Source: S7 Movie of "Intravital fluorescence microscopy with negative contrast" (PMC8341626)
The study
The authors image bone marrow and lymph nodes of living, anaesthetised mice by two-photon microscopy. A cell-impermeable fluorescent tracer fills the extracellular fluid, so that unlabelled cells are seen as unstained shapes against it (negative contrast).

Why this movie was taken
It is one of the examples of using the method to follow cell behaviour in the lymph node; a companion movie films B cell regions. The surgically exposed popliteal node is filmed near the subcapsular sinus after tracer injection into the footpad, from where it drains through lymphatics. The tracer for this movie is not stated (Evans blue or 70 kDa FITC-dextran elsewhere in the paper); mice were probably wild-type C57BL/6. Single grayscale panel, apparently with inverted display: dye-filled spaces dark, unlabelled or dye-excluding objects bright. No label marks the sinus or any cell type. One frame per minute, 30 min in total; image 390 x 186 µm (about 0.36 µm per pixel); no printed clock or scale bar.

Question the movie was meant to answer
Do unlabelled cells in this part of the lymph node move, and if so, where and how much?

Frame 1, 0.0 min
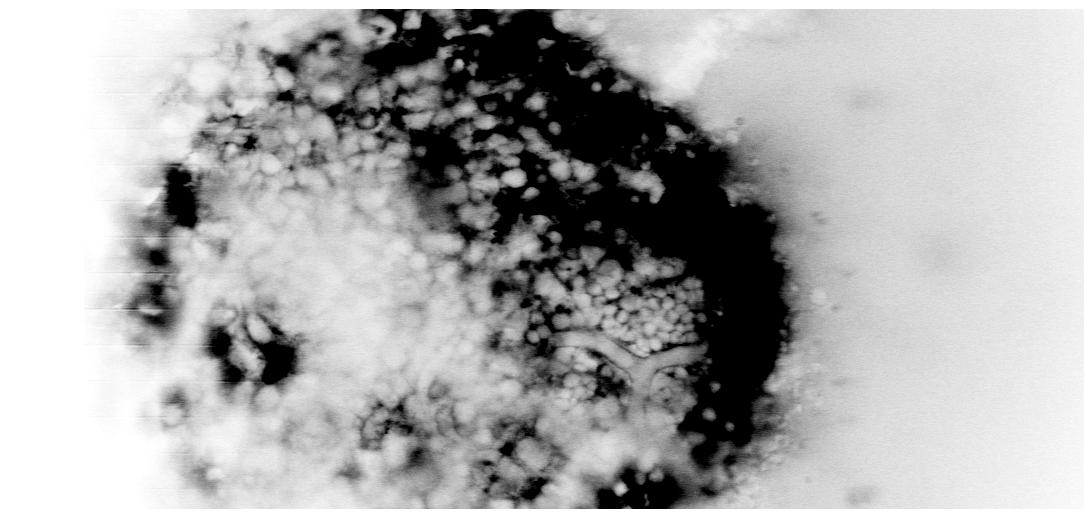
The popliteal node is filtering lymph arriving from the footpad, and the tracer carried in that lymph outlines its unlabelled cells by filling the space around them. The broad, tracer-filled crescent beneath the node's edge is most likely the subcapsular sinus, about 25-30 µm across here, where lymph enters before percolating inward. A few isolated round cells lie in it, either floating or attached. Inside it, tightly packed cells about 5-6 µm wide fit lymphocytes, with thin seams of tracer between them. Their position suggests the outer cortex, but B cells, T cells and macrophages cannot be told apart by shape alone.

A forked vessel, roughly 7-8 µm wide, runs past this cluster. Its lumen excludes the tracer, as expected of a blood capillary when dye arrives by the lymph, and a thin tracer line follows its wall. Tracer pockets farther inside may be other sinuses or interstitial spaces; the paler centre is poorly resolved, so cell density there is uncertain.

In other work, lymph node lymphocytes crawl at several micrometres per minute along stromal networks, while many sinus macrophages stay put. One frame shows no motion, so the next 30 minutes will test which cells move, with the capillary as a landmark for tissue drift.

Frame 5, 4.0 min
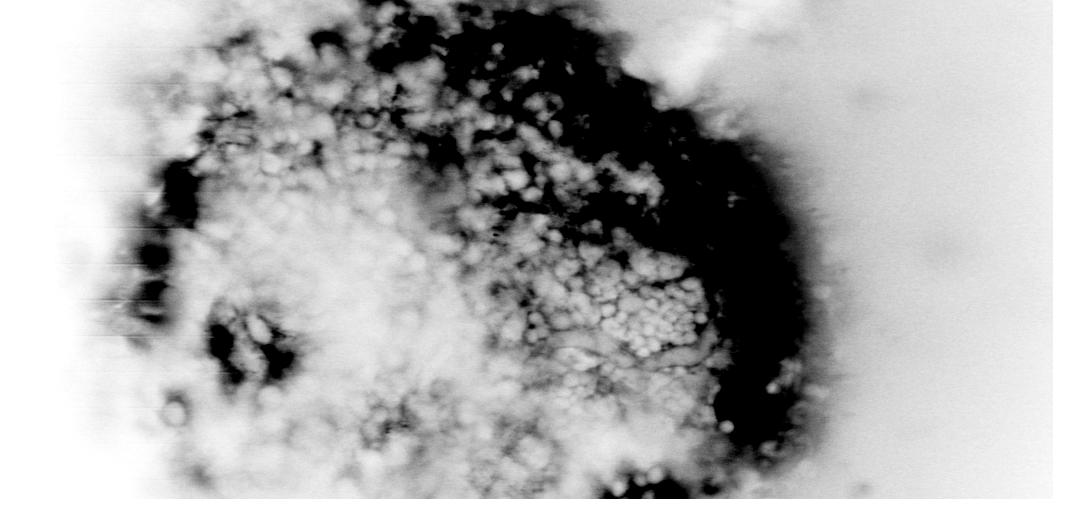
The packed lymphocyte-like cells hold their places for the first three minutes, with no crawling beyond about 1 µm. Recognisable cells in the cluster keep the same neighbours beside the forked capillary; movement into and out of the plane would still be hard to see.

Several isolated round cells at the inner margin of the sinus also stay within about 1-2 µm of their positions. This favours attachment over free floating, perhaps to the sinus floor or to processes crossing the lumen, though their identity remains unknown.

Between 3 and 4 min the tissue itself shifts: the fork largely fades, another stretch of vessel appears, and the sinus's outer border sits about 8 µm farther out. Because these change together, a different depth is now in focus, probably deeper in the domed node, rather than the sinus dilating or the vessel remodelling. A smaller, reversible shift occurred at 1 min. Breathing, muscle movement or tissue settling could cause either; newly visible cells are not evidence of migration.

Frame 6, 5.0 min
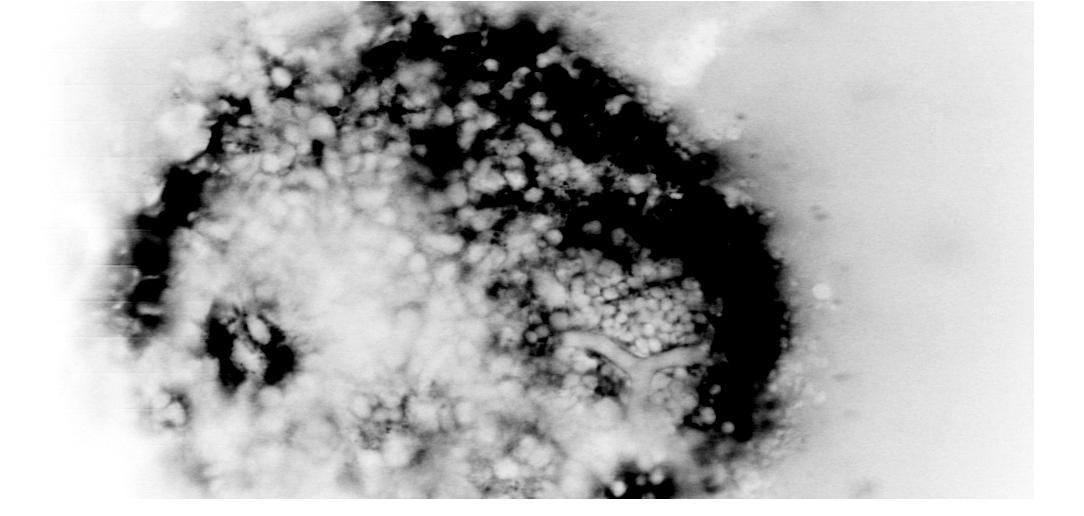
The node has returned to roughly its earlier depth: the forked capillary reappears as three joined, tracer-excluding arms, and the sinus's outer border is back inward by about 8 µm. The return of the same fork confirms that the vessel never remodelled and the sinus did not dilate. It also makes one-way settling a less likely cause of the 4 min shift than a transient push, such as breathing or muscle movement.

The lymphocyte-like cells still form a compact cluster in the crook of the fork, and two bright round cells against the vessel wall are still there. Nearly every cell in the cluster can be matched before, during and after the shift, to within about half a micrometre. The cluster has therefore neither dispersed nor crawled during the disturbance.

Single cells at the sinus margins appear or vanish along with the shift, so they cannot be counted as entering or leaving. Tracer still fills the sinus and outlines the vessel without visibly entering its lumen.

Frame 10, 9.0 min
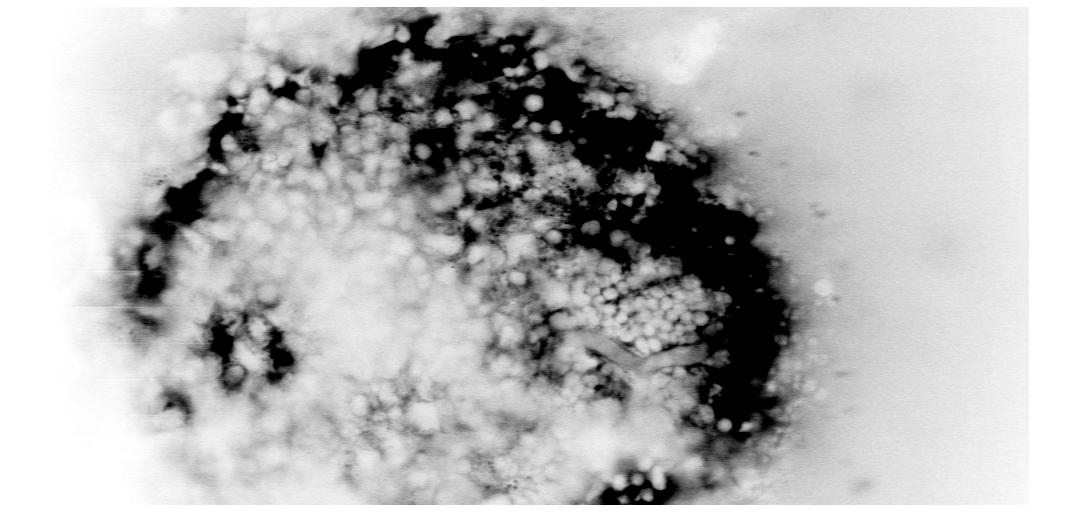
A sinus cell now appears to be on the move, while the lymphocyte-like cells in the vessel crook stay settled. Beyond the fork, a bright cell about 10 µm long emerges from the sinus margin at 7-8 min, lies against a round cell there, and is past it by 9 min. If this is one cell, it covers about 10 µm each minute. The round cell it passes barely shifts, so tissue drift cannot explain the movement; at this pace it is more likely crawling than being carried by lymph.

Matched cells in the packed cluster stay within about 0.5 µm from 5 to 9 min. Two round cells at the sinus's inner margin also stay put, and a small profile in the lumen keeps its position from 6 to 9 min, so these are probably tethered. A ragged mass about 15-20 µm across holds its place while its fringes vary. It could be sinus macrophages extending and retracting processes, or lattice strands at changing depth.

Tissue lining the sinus roof increasingly interrupts the tracer by 8-9 min, while the fork's third arm fades. A slightly shallower focal plane explains both better than cells invading the sinus, and also why the remaining arms look greyer.

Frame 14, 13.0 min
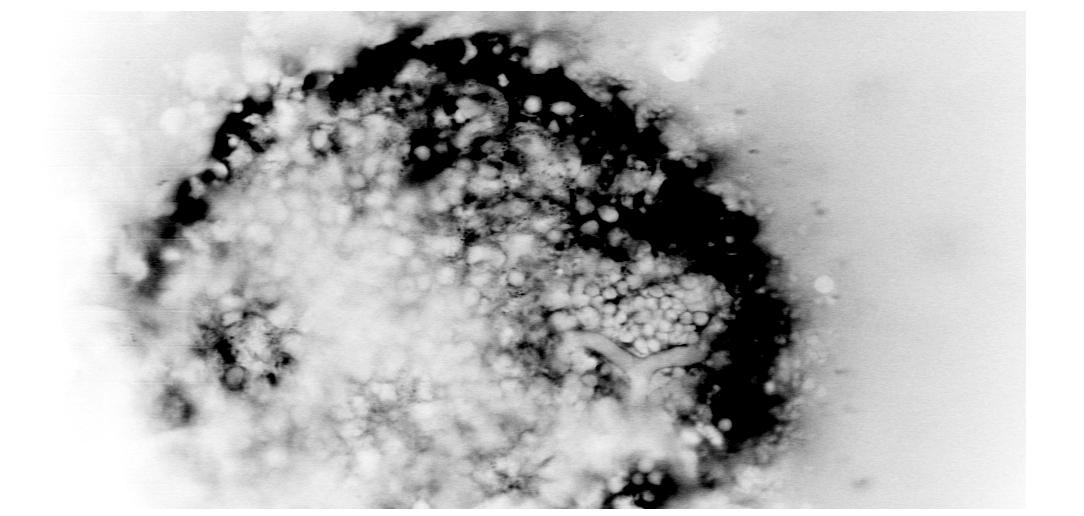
Sinus cells keep travelling while the lymphocyte-like cells beside the capillary stay put. The bright cell beyond the fork moves on by about 5 and then 10 µm at 10 and 11 min. At 11 min it is drawn out, with a thin process reaching toward the inner margin, as a crawling cell would be, and it is gone from this stretch by 12 min. The round cell it passed is still in place. More bright cells appear at the same end of the sinus at 12-13 min.

Nearly all matched cells in the packed cluster stay within about 0.5 µm of their 9 min positions. The vessel's third arm returns by 12-13 min, so it had only left the focal plane.

At the sinus's far end from the fork, its tracer band narrows and fades, and the deeper tracer pocket becomes patchier, while the sinus near the fork stays broad. The node is probably tilting or deforming through the focal plane; locally reduced lymph filling is also possible. Along that thinning sinus, a hooked cell stays at its margin throughout, fitting attachment. Just inside, a round cell ringed by tracer appears at 13 min where there had been a tracer gap: perhaps crawling, but perhaps arrival in focus.

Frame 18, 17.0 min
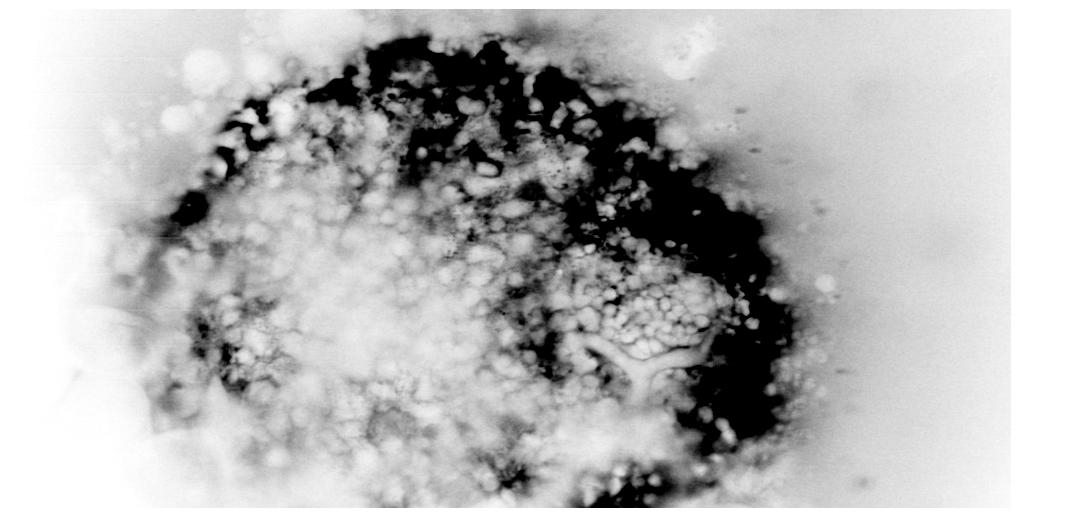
The lymphocyte-like cells in the capillary's crook stay packed, shifting by about 1 µm at most, while the sinus contents change every minute. Attached and changing cells share the same lumen. Beyond the fork, two round cells still hold their places, and at 17 min a bright cell lies against one of them. The pair at the inner margin, read as attached, hold through 14 min, then shrink or vanish and are replaced by irregular profiles by 16-17 min. The ragged mass breaks into smaller pieces. Detachment, crawling or macrophage processes changing shape could do this, but a tilting focal plane could too, although the fork staying sharp argues against a large shift beside it. Nearer the sinus roof, one round cell holds its place from 15 to 17 min while its neighbours change shape and arrangement.

Beside the cluster's pointed end, several small profiles appear in the lumen from 14-15 min and enlarge without moving. Growth in place fits attached cells rising into focus or spreading better than cells crawling in.

Just inside the sinus, an oval cell about 8 µm long is partly rimmed by tracer from about 15 min, and a nearby pocket darkens. Tracer may be entering opening gaps, or existing gaps may be coming into focus.

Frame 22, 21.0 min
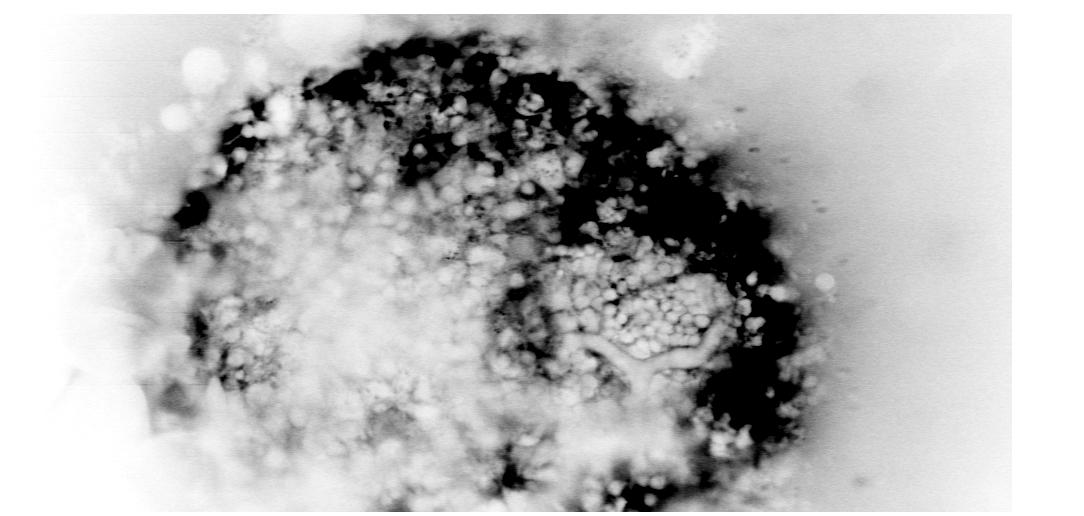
Movement along the sinus shows clearly while the lymphocyte-like cells in the capillary's crook stay packed, with matched cells within about 0.7 µm over four minutes. Beyond the fork, the bright cell seen at 17 min appears to move about 11 µm by 18 min, 10 µm by 19 min and 7 µm by 20 min. It is angular at 18 min, and its path and pace resemble those of the earlier mover. The round cell it leaves behind shifts only slightly, so this is probably crawling along the sinus. By 20-21 min a clump of cells occupies the sinus edge there.

Beside the cluster's pointed end, two neighbouring cells hold their spacing while one becomes more ragged by 21 min, as an attached cell changing shape might. A depth change contributes at 20 min, when a longer stretch of capillary comes into view and the nearby sinus border shifts.

The ragged mass is gone from its old place by 20 min. A compact clump now sits about 10 µm away, nearer the cluster, where a bright round cell had been. The oval cell keeps a tracer gap at one end, and by 21 min a round cell sits in the nearby pocket.

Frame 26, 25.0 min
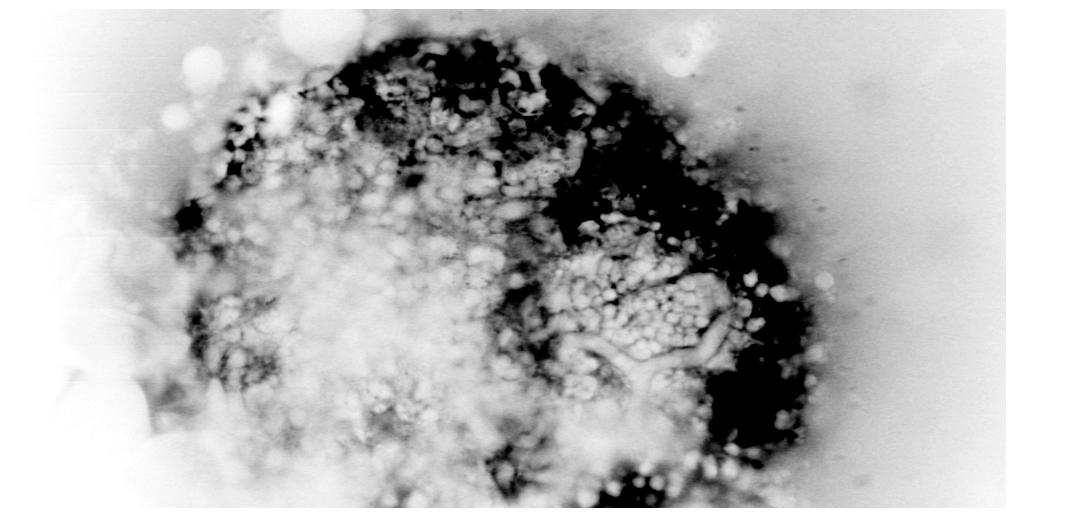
Cells in and along the sinus keep changing, while the lymphocyte-like cluster beside the capillary stays packed, its matched cells within about 0.5 µm. On the sinus floor just outside the cluster, a compact clump about 10 µm across becomes ragged at 22 min, then gives way to a flatter profile along the margin by 24-25 min. A rounded neighbour stays in place throughout, favouring a local change such as spreading or retraction over wholesale tissue displacement. Macrophages or dendritic cells could do this, but identity is a guess. Near the roof, cell profiles rearrange each minute above a thin arc that stays fixed. The round cells beside the cluster's pointed end also hold their places.

Beyond the fork, the clump at the sinus edge is gone by 23 min and other lumen profiles become sparse by 25 min, through crawling, lymph transport or loss from focus.

Farther inside, a tracer pocket over 20 µm long shrinks stepwise to about 6 µm as cell profiles occupy it, losing more than half its tracer-filled area in four minutes. Cells may be moving in, but the node is still tilting slowly, so a local depth change remains possible.

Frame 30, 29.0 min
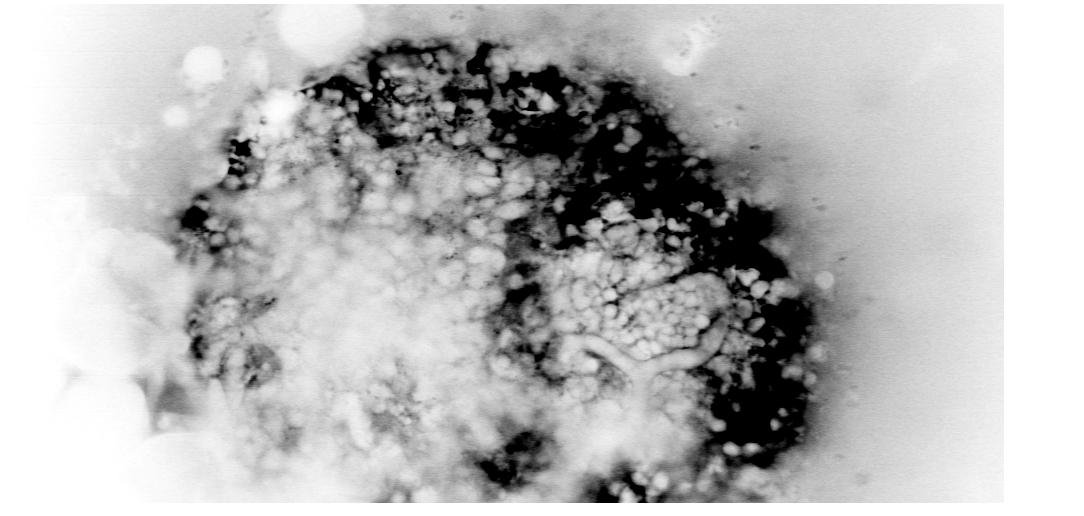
The sinus remains the changing compartment, and the packed lymphocyte-like cells stay settled beside the capillary to the end, within about 0.5 µm over the last four minutes. Beyond the fork, the sinus lumen is almost free of cells at 25-26 min, then round and irregular profiles occupy it from 27 min and are still present at 29 min. The earlier sparseness was therefore temporary. Small round profiles also multiply along the cluster's sinus face. Cells may have arrived in lymph or crawled from its walls, but the fork's tracer border also changes, so a small depth shift probably contributes.

The flattened profile on the sinus floor rises again from 26 min and is a broad clump by 28-29 min, so its flattening was reversible, as in a cell extending and retracting in place.

Beneath the thin arc near the roof, a tongue of cells along the inner margin recedes and tracer opens there, while profiles multiply near the roof. Elongated cells just inside keep their places, favouring local rearrangement over whole-tissue displacement. The inner pocket nearly closes by 28-29 min.

Over the movie, unlabelled cells move mainly in and along the sinus, whereas the cluster is almost still. Shape cannot establish which cells move.

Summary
The popliteal node filters lymph from the footpad. Tracer in that lymph fills the probable subcapsular sinus and thin seams between cells, so unlabelled cells stand out by excluding it. A forked, tracer-excluding vessel, probably a blood capillary, cradles packed lymphocyte-like cells about 5-6 µm wide.

The cluster stays beside the vessel from 0 to 29 min and its cells are almost still. The node itself shifts: at 4 min the fork fades and the sinus border moves about 8 µm, and both return by 5 min, showing a passing change of depth. From about 8 min the far sinus narrows and fades while the border near the fork later moves outward, so the node probably tilts or deforms. It also slides nearly 30 µm sideways over the movie, which has been aligned out of the frames.

In the sinus, attached and moving cells share one lumen. A round cell beyond the fork stays for about 20 min. Bright cells pass it at 8-11 and 17-20 min along similar paths, at about 10 µm per minute. A ragged mass disperses at 15-20 min, a clump on the sinus floor flattens by 24-25 min and rises again by 28 min, and the lumen beyond the fork empties by 25-26 min and refills from 27 min. A deeper tracer pocket nearly closes as cell profiles crowd it from 22 min.

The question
Yes, for the sinus. The best evidence is the two bright cells beyond the fork: one travels about 30 µm between 7 and 11 min, the other about 25 µm between 17 and 20 min, past a near-stationary cell. One is drawn out with a thin process and the other is angular, which fits crawling. The one-minute gap means each path is the simplest reading, not a certain track. Shape changes on the sinus floor support local activity; the refilling from 27 min is weaker support, because focus also shifts.

In the capillary's crook, matched cells move no more than about 1 µm in any four minutes, and most can still be matched for longer. In the companion movie near B cell regions, packed cells are similarly still. Out-of-plane crawling cannot be excluded. Depth changes and the lack of labels prevent moving fractions or identities.

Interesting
1. Two bright cells take a similar route along the sinus about nine minutes apart, while round cells stay attached beside it. In other work, lymphocytes cross the sinus floor, macrophage CD169 helps hold them, and cells that detach are carried quickly out of view (PMC5017864). A shared adhesive path along the sinus wall is a guess, as are the cells' identities; lymph-borne neutrophils also gather here (PMC8231499). Faster z-stacks with labelled lymphocytes, neutrophils and CD169+ macrophages, with and without CD169 blockade, would test it.

2. The packed cells are much stiller than expected: lymph node T cells average more than 10 µm per minute in other work (PMC4865483). Movers in the same field argue against general cooling or tissue death. The cells may be a different, resting or confined population, or the cluster may be poorly perfused locally. Confidence in the stillness is high, in any cause low; labelled B and T cells with temperature and blood-flow readouts would separate these.

3. The capillary lumen continues to exclude most tracer for 29 min, despite tracer along its wall. The endothelium may restrict entry, or blood flow may dilute what enters. Exclusion is fairly certain, its cause is not; an intravenous dye of another colour and tracers of graded size would test it.

